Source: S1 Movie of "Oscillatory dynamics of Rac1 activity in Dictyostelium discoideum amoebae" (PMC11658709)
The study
The authors film where the active, GTP-bound form of the small GTPase Rac1, a regulator of the actin cytoskeleton, is found in living vegetative amoebae, compare it with its effector DGAP1, and build a reaction-diffusion model of the two proteins.

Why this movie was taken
It is one of several example cells in the basic description of active Rac1 in unstimulated cells, before DGAP1 is considered. An AX2 cell expresses the fluorescent probe DPAKa(GBD)-DYFP, which binds specifically to Rac1-GTP; brighter signal (white on black) means more probe, read as more active Rac1. There is a single panel and a single channel, taken by confocal microscopy as an optical section about 1 µm thick through a cell typically 5-10 µm thick. The printed clock runs from 0.00 s to 701.76 s over 409 frames, about 1.7 s apart. No scale bar is visible in the frames shown; the average perimeter of the observed cells is about 40 µm.

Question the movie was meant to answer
How is active Rac1 distributed around the cell edge, and does this distribution change over time, and if so, how?

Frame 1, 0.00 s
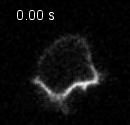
This vegetative *Dictyostelium* amoeba is already polarised without any applied stimulus: Rac1-GTP is concentrated along roughly one side of its cortex. Rac1 is a membrane-associated switch. Exchange factors load it with GTP, GAPs promote hydrolysis back to GDP, and inactive Rac1 can leave the membrane for a cytosolic pool. Other work shows that active Rac1 recruits effectors, some driving Arp2/3-dependent actin assembly in protrusions, others, such as DGAP1, organising contractile cortex elsewhere. The DPAKa(GBD) probe binds only the GTP form, so it reports where active Rac1 sits, not total Rac1 or actin itself. The experiment asks whether such domains stay put or rearrange spontaneously.

In this section, probe is strong and nearly continuous along an angular margin, where concave stretches run between pointed corners and one short spike projects outward, probably a small filopodium. The domain extends partway up one flank, then fades into a smoothly rounded opposite cortex with only weak signal, while the interior is dark, so little probe is visible in the cytosol. Faint signal beyond the margin may be thin protrusions partly outside the optical plane. Enrichment at an irregular edge fits a protrusive front, but one frame cannot show whether that edge is advancing.

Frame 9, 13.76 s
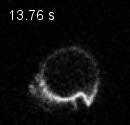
The amoeba is moving toward its Rac1-rich side: the weakly labelled rear cortex retracts by roughly a fifth of a cell diameter and the body rounds up, while the enriched margin pushes out on one flank. This supports reading that margin as a protrusive front. The spike seen at the start broadens into a probe-rich lobe, so it was probably an early pseudopod rather than a filopodium. Beside it, a second projection appears within two seconds and lengthens into a thin, filopodium-like process, leaving a concave pocket that is still open.

The Rac1-GTP domain is already shifting along the cortex. Probe roughly halves at the corner on the lobe's flank, which is absorbed, while it roughly doubles beyond the opposite corner, where patchy ruffles form, some perhaps partly out of plane. The domain's centre has moved about a fourteenth of the perimeter toward the ruffles, or 0.2 µm/s if the perimeter is average. Probably, local activation drives Arp2/3-dependent actin assembly at the front while actomyosin tension, not visible here, draws in and rounds the rear.

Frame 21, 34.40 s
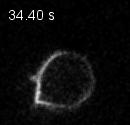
The Rac1-GTP domain is moving around the cortex, so the amoeba's polarity axis is turning. Over about 20 s, probe fades from the former lobe side and then much of the old front. Meanwhile the ruffled flank stays enriched, and signal builds progressively in the cortex beyond it, which was weakly labelled before. The corner between front and flank barely moves from about 24 s while probe redistributes past it, so whole-cell rotation is unlikely to explain the shift. Probably Rac1 is newly activated at the domain's advancing end and inactivated at its trailing end, with cytosolic exchange linking the two. Membrane flow is not excluded.

The pocket was transient: its floor pushes out and the thin process is gone by 20.64 s. The ruffles merge into a thick, mesh-like zone, perhaps a sloping membrane in the optical section, then resolve into a sharp edge. A short new projection appears on the enriched flank, suggesting that protrusive activity is following Rac1.

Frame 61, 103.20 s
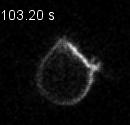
The Rac1-GTP domain continues around the cortex in the same sense as before, as a travelling front. Its centre sweeps about two fifths of the perimeter in 69 s, roughly 0.2 µm/s if this cell's perimeter is near average. The flank that carried it at 34 s now has only weak probe. Signal is strongest between two protrusions and extends ahead into the next flank.

The protrusion at the apex weakens and, from 69 s onward, drifts slightly against the direction of travel as the domain passes it, again arguing against whole-cell rotation. Protrusions follow the domain: the small flank projection thickens into a lobe bordering a concave pocket by 57 s, becomes a corner by 69 s, and flattens as probe fades. New projections meanwhile rise further along the domain.

A second patch brightens nearly opposite around 57 s but is gone by 69 s. Another appears in the cortex well behind the domain around 77-90 s and also fades. Both may have lost a competition for a limited pool of inactive Rac1 or its activators.

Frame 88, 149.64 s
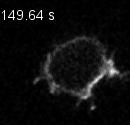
The Rac1-GTP domain keeps travelling in the same sense. It passes the side protrusion and settles on the next flank, with its centre advancing roughly a quarter of the perimeter in 46 s, close to the earlier speed. At 110-119 s both flanks of the protrusion carry probe. The old flank then fades quickly, mostly by 134 s, so activation at the leading end overlaps with loss at the trailing end.

The newly enriched flank first caves in, becoming a probe-rich cup with a sharp lip by 134-141 s, then opens into a nearly straight edge. It resembles a macropinocytic cup, which AX2 cells commonly form, but no closure is visible in this section. Its floor probably pushed outward instead. The protrusion stays bright, branches and sends out thin processes, while the weakly labelled rear retracts as the amoeba shifts toward it.

By 149.64 s, two projections and a weaker patch appear on the opposite cortex, possibly a competing domain.

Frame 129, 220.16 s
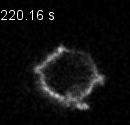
The single travelling Rac1-GTP domain gives way to two domains at opposite ends of the amoeba, before one broad domain re-forms. The opposite patch seen at 149 s strengthens rather than dying out, and by 174 s probe runs from it, past the old flank, to the side protrusion and beyond, leaving only one side weak. The old flank then loses most of its signal by 186 s, splitting this arc in two.

The amoeba elongates between the two enriched ends, consistent with protrusive fronts pulling against each other. The first patch spreads onward in the earlier sense of travel. The other domain shifts the opposite way and is largely gone by 220 s, as its end retracts and the body rounds up. Meanwhile, the recently depleted flank regains probe, so inactivation there was reversible.

Probably, local activation sustains each domain while competition for shared Rac1 or its regulators destabilises their coexistence. Edge blur late in the interval, probably sloping membrane, makes exact boundaries uncertain.

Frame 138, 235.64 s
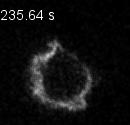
The broad Rac1-GTP domain stops travelling for about 15 s and stays on most of the cortex, while the amoeba concentrates its protrusive activity along one flank. Between 223 and 230 s, the corner there extends a probe-rich process that, with the neighbouring apex, frames a cup. This resembles the earlier macropinocytosis-like cup, and again I see no closure: the outer lip disappears as a distinct structure by 234 s, leaving a shallower pocket below a lengthened apex.

The adjoining flank then thickens outward into a mesh-like zone, probably ruffles or sloping membrane, while the inner edge of the labelled band barely moves. The weakly labelled cortex across the cell draws in, as expected of a rear. However, the still-labelled corner opposite the active flank also retracts, after briefly extending a thin process. Active Rac1 therefore does not guarantee protrusion; local effectors or cortical tension probably decide the outcome.

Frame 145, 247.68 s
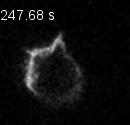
The broad Rac1-GTP domain collapses to a compact front, restoring a clear front-rear axis. The cortex opposite the apex loses most of its probe within about 5 s, and the adjoining rear flank stays weak. This loss spreads over a long arc almost at once instead of sweeping along it, which suggests widespread inactivation or unbinding, though a sloping membrane may add to the blur there. The active flank brightens meanwhile, and its domain ends abruptly at the corner by 244 s. Released Rac1 may be feeding this winner, but probe redistribution alone could contribute.

The amoeba moves toward the enriched flank: its mesh-like zone resolves into a sharp, advanced outer edge while the inner signal fades, and the depleted side retracts. The corner that retracted earlier has now lost its probe, so its withdrawal preceded most of the local Rac1 inactivation.

Around 237-241 s the apex briefly extends a lip over the pocket, which then opens without visible closure as the apex becomes a spike and the front corner grows a thin process.

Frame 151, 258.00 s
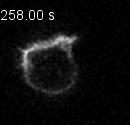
The Rac1-GTP domain is on the move again, redirecting the front from the advanced flank toward the apex. Probe drains from the end of that flank farthest from the front corner, mostly after 252 s, while the arc from front corner to apex stays bright and widens, with signal building just past the apex. The front corner and its thin process persist, shifting slightly the other way, so whole-cell rotation does not explain this. Probably, inactivation trails while activation continues ahead.

Protrusion follows the shift: the apex spike lengthens and leans away from the front corner, and its base fills into a probe-rich wedge. The shallow pocket flattens into a thick, nearly straight edge as its floor moves outward, so this cup also ends without visible closure.

The rear retracts by about a fifth of a cell diameter, and the emptied corner rounds off, consistent with cortical contraction. The rear's diffuse edge becomes a thin, weak line, supporting a sloping membrane earlier; its slightly clearer signal need not mean Rac1 reactivation.

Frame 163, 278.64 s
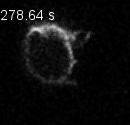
The Rac1-GTP domain keeps travelling past the apex, turning the front further in the direction begun by 258 s. Probe leaves the flank behind the front corner, while the formerly weak cortex beyond the apex becomes a continuous enriched line from about 264 s. The domain's centre moves roughly a sixth of the perimeter in 20 s, about 0.3 µm/s with an average perimeter, consistent with activation ahead and inactivation behind.

The apex protrusion does not travel with the domain. Its wedge sends out two thin, filopodium-like processes by 268 s, then breaks into faint fragments outside a smooth, still enriched cortex. It probably retracts or leaves the optical plane, so losing it does not require losing Rac1-GTP at its base.

On the newly enriched flank, a blunt corner gives way to a short spike by 278 s, so protrusion again follows activation. The front meanwhile advances and the rear retracts by about a fifth of a cell diameter, although faint processes at the weak rear show that small projections need not have strong enrichment.

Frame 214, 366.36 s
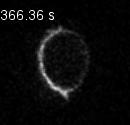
The Rac1-GTP domain makes its longest sweep so far, carrying the amoeba's front well over half way around the cortex in 88 s. With an average perimeter, that is about 0.26 µm/s, but the sweep is uneven: about 0.3 µm/s until 308 s, roughly half that to 337 s, then fast again. During the slow phase, the leading corner folds into a ruffled pocket. The flank just beyond it brightens from about 330 s and stands out as a patch by 337 s, set off from the main domain only by the dimmer pocket. The two are continuous by 351 s, lengthening the domain to about half the cortex before the trailing end fades. This fits new activation ahead of the domain, although a patch so close could also have spread from it.

The cell body follows, its path curving in the same sense as the domain. The apex protrusion shrinks to a bright stub by 292 s, then disappears, supporting retraction. New thin processes arise along the advancing domain. One, probably the same spike, goes from mid-domain at 337 s to the trailing end at 366 s, again arguing against whole-cell rotation. The abandoned cortex becomes smooth and rounded.

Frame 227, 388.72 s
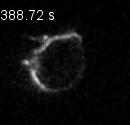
The Rac1-GTP domain keeps travelling around the cortex at about its previous pace, moving its centre by roughly a seventh of the perimeter in 22 s, while the amoeba begins building protrusions inside it. Probe leaves the base of the trailing spike by about 373 s, before the spike, briefly drawn into a thin process, shrinks to a stub and vanishes. Ahead, signal passes the opposite spike and forms a new enriched corner by 382-389 s, fitting loss behind and activation in front.

Within the domain, the smooth edge turns diffuse from 382 s, then projects as a bright-tipped protrusion. A thin process, first visible apart from the cortex, joins a bright knob nearby, so it probably entered the section from above or below. Between them the enriched cortex is concave, another cup-like pocket, still open. The weak gap splitting the domain may be sloping membrane rather than local inactivation. The body moves slightly toward the enriched side as the weak rear draws in.

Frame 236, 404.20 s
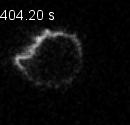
The Rac1-GTP domain keeps turning in the same sense at about 0.2 µm/s, now mainly by losing its trailing end. The flank behind the bright-tipped protrusion loses most of its probe between 394 and 402 s, while the cortex beyond the leading corner gains only a modest signal by 402-404 s. Inactivation therefore seems to outpace new activation, and the strongly enriched arc shortens.

The protrusion lengthens into a thin process until 399 s, then its base widens and its interior becomes dark between two labelled edges by 402 s as the tip draws back. Probably cytoplasm entered as the base widened, turning a filopodium-like process into a small pseudopod. It now marks the domain's trailing boundary, brighter on its leading side.

The neighbouring knob briefly forms a tiny loop, then merges into the cortex. The pocket becomes shallower without visible closure, its floor blurred by probable ruffles. The earlier weak gap fills within seconds, supporting sloping membrane, though quick reactivation is possible. The leading corner rounds off, and the weak rear retracts slightly.

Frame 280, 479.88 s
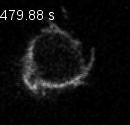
The Rac1-GTP domain first speeds up along its usual course, then stalls, and the amoeba nearly loses its polarity before a new front wins on almost the opposite side. Between 404 and 430 s the domain's centre sweeps about a third of the perimeter, faster than most earlier sweeps. The trailing pseudopod loses probe and is absorbed into rounded cortex, as expected of an abandoned front.

By 442 s most of the cortex is weak, leaving a compact, mesh-like patch where a pocket had formed, probably a ruffle or cup, without visible closure. Probe then returns to distant, previously depleted cortex, and by about 455 s it is spread almost evenly around the edge. Because the old patch has not yet dimmed, this is a net gain of cortical probe rather than a simple transfer. At 467 s the old patch has spread back against the travel direction, only one flank is weak, and the opposite edge grows two probe-rich corners as the cell squares off. The old patch fades only after about 471 s. By 479 s the opposite arc dominates, with one corner drawn into a long curved process and the other broadened into a lobe.

Probably new activation far from the old domain outcompeted it for shared Rac1 or regulators, so polarity can reset as well as travel.

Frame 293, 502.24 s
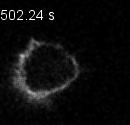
The amoeba commits to its newly won front: the Rac1-GTP domain holds the same side for nearly 20 s, and the body moves that way while the weakly labelled rear retracts by about a quarter of a cell diameter. The jump in polarity therefore redirected movement, not just the probe.

Protrusions turn over faster than the domain beneath them. The long curved process swings outward, thins and is gone from the section by 492 s. The lobe sharpens into a spiked corner by 487 s, making the cell nearly triangular, then rounds off; the notch beside it smooths without visible closure. The edge between them stays enriched, so its Rac1-GTP does not depend on either projection.

From 499 s, the domain begins shifting past the former lobe. The edge toward the vanished process dims, while the flank beyond stays enriched, thickens into probable ruffles and raises new small corners. Signal along the rear looks slightly clearer by 502 s, but focus could explain that.

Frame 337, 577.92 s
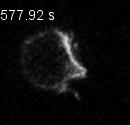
The Rac1-GTP domain takes up the shift begun at 499 s and sweeps about half the perimeter by about 566 s, turning the front nearly opposite. With an average perimeter this is about 0.3 µm/s, like earlier sweeps. The old flank empties between 514 and 528 s, while probe has already spread onto the previously weak cortex ahead. By 540-552 s the domain covers about half the edge, before the trailing end fades, again consistent with activation ahead and inactivation behind.

Movement turns with the domain but not at constant speed. The body heads toward the enriched side until about 516 s, then nearly stops while the broad domain sweeps past, and from about 562 s moves quickly toward the new front as the opposite cortex retracts. A compact front may thus be needed for effective advance.

A bright body enters from outside at 543 s, approaches at about 2 µm/s and reaches the depleted cortex by 547 s, where it leaves a bright patch that fades by about 554 s. It is probably a retracting process or a detached fragment, so the patch need not report a new site of Rac1 activation.

At the leading end, a spike at 540 s becomes thin processes, then knobs appear along this flank. By 578 s the domain is compact and a probe-edged wedge, probably a pseudopod, projects where a knob stood, beside an open notch.

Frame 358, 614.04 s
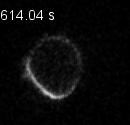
The amoeba hands its front from one flank to another, as a new Rac1-GTP domain forms before the old one collapses. From 585 to 590 s, probe builds in patches on the weak cortex beyond the wedge while the old flank stays bright. That flank then dims along its length within about 5 s, and by 602 s the new patch dominates. It next extends into the former rear, settling there by 614 s, with the centre about 40% of the perimeter from its starting point. The overlap followed by sudden loss favours competition for shared Rac1 or its regulators over a domain simply sliding along the membrane.

Protrusion follows: the wedge broadens, then is absorbed as its probe fades, and thin processes arise on the new patch. These give way to a ruffled, cup-like edge by 602 s, which smooths without visible closure. The body shifts toward this front, and the newly weak opposite cortex retracts and rounds, probably under cortical tension.

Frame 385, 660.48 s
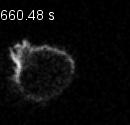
The Rac1-GTP domain turns the front again, this time first building protrusions and then abandoning its trailing end. Until 645 s, probe persists on the old front while spreading along the flank ahead. Between 645 and 653 s, the trailing corner loses most of its signal and rounds off. Separately, cortex across the cell brightens from about 633 s, and by 653 s signal along the intervening edge joins this patch to the main domain. Since weak cortex lay between them, this favours new activation at a distance over simple membrane flow. By 660 s the strongest signal has moved about a quarter of the perimeter, while the patch's first site is already fading.

A knob at 622 s broadens into a wedge with a dark interior by 636 s, probably a pseudopod filling with cytoplasm. The notch beside it is replaced by mesh-like ruffles at 653 s, then a sharp flank and a cup-like, ruffled corner, without visible closure. The body shifts toward this active side as the opposite edge retracts, although that edge is now partly labelled. A thin process on weak cortex at 629 s is transient.

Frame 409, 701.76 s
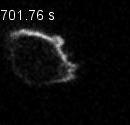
The Rac1-GTP domain ends the movie in another sweep in the usual sense, moving its strongest signal roughly a quarter of the perimeter in 41 s, close to earlier speeds. The old front dims mostly between 667 and 681 s, while the edge that had joined it to the distant patch brightens into the new front. The patch thus lay in the direction of the next turn, but since that was also the usual direction, the movie cannot show that the patch steered it. Probably, new activation ahead and inactivation behind again outweigh membrane flow.

The cup-like corner becomes a wedge by 667 s and a rounded lobe by 674 s, without visible closure. The dip beside it fills by 702 s as its floor moves outward. Further along the domain, a corner forms at 695 s and becomes a knob, while the leading corner ruffles and probe reaches the cortex beyond it. The body advances toward the enriched edge as the weak rear draws in by about a quarter of a cell diameter.

Across the movie, unstimulated Rac1 activity is usually polarised into one domain that circles the cortex in one sense, with two interruptions in which it broadens or splits before re-forming.

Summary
Rac1 cycles between a GTP-bound form on the membrane and an inactive form that can return to the cytosol. Active Rac1 recruits effectors, some of which drive actin assembly. This unstimulated amoeba usually concentrated Rac1-GTP in one cortical domain, where most protrusions arose, while weakly labelled cortex generally retracted and rounded.

The domain circled the cortex from the start, and every sustained sweep ran in the same sense: about two and three quarter turns by 430 s and nearly one and a half more from 502 to 701.76 s. A turn took roughly 140-160 s, or about 0.25-0.3 µm/s with an average perimeter. Two interruptions broke the travel. Two opposite domains coexisted around 178-205 s, then a broad one formed (220 s) and collapsed to a compact front by 247 s. Travel stalled again after 430 s, polarity almost vanished at 455 s, and a nearly opposite front won by 479 s. Cell movement closely followed the domain's direction, so the path curved back: about four cell diameters travelled gave a net displacement of only half a diameter. Probably, activation ahead, inactivation behind and competition for shared Rac1 or its regulators produced this behaviour.

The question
Active Rac1 is distributed unevenly around the edge, and the pattern changes continually. Usually one arc is strongly enriched (0, 278.64 and 701.76 s) and rotates around the cortex (0-150, 258-430 and 502-701.76 s). At times the enriched arc covers most of the cortex (220.16 and 455 s) or splits in two (186 s). The front can also be re-established elsewhere (442-479 s).

The movie answers clearly for this cell in this optical section, but only partly in general. In the paper's example of a stationary domain, the same measure wanders by about a third of a turn without net rotation, so the circling is not forced by the probe. One cell cannot show how common each pattern is, sloping membranes blur some boundaries, and probe alone does not reveal the mechanism.

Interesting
New patches may challenge the existing front. Those at 57 and 77-90 s died out, one across the cell at 149 s grew into a second domain, and one beyond the wedge at 585-590 s took over. A distant patch at 636-653 s joined the main domain. They could be seeds competing for a shared pool, but summed cortical probe rose by half between 439 and 468 s, so the membrane pool is not fixed, and competition for the probe itself is possible. Confidence is moderate: patches could connect outside the section. Fast volumetric imaging and local photoactivation of Rac1 would test this.

Rac1-GTP and protrusion sometimes separate. A labelled corner retracted before losing most of its probe (around 230-247 s), and protrusions disappeared from still-enriched cortex (278 and 492 s). In macropinocytic cups of growing AX2 cells, active Rac covers a wider area than the narrow ring of the actin activator SCAR [PMC5154761], so a downstream step may decide the outcome, as may tension. I am fairly confident of the separation, less so of its cause. Co-imaging SCAR, F-actin and myosin II, with myosin inhibition, would help.

Cup-like pockets opened repeatedly without visible closure (134-150, 223-258 s). In growing AX2 cells most large actin projections are macropinocytic cups rather than pseudopods [PMC5154761], and cups can fail when their signalling domain fades [PMC7614961]. These may be failed cups or simply ruffles. Confidence is low in one section; volumetric imaging with fluorescent dextran and a PIP3 marker would distinguish them.

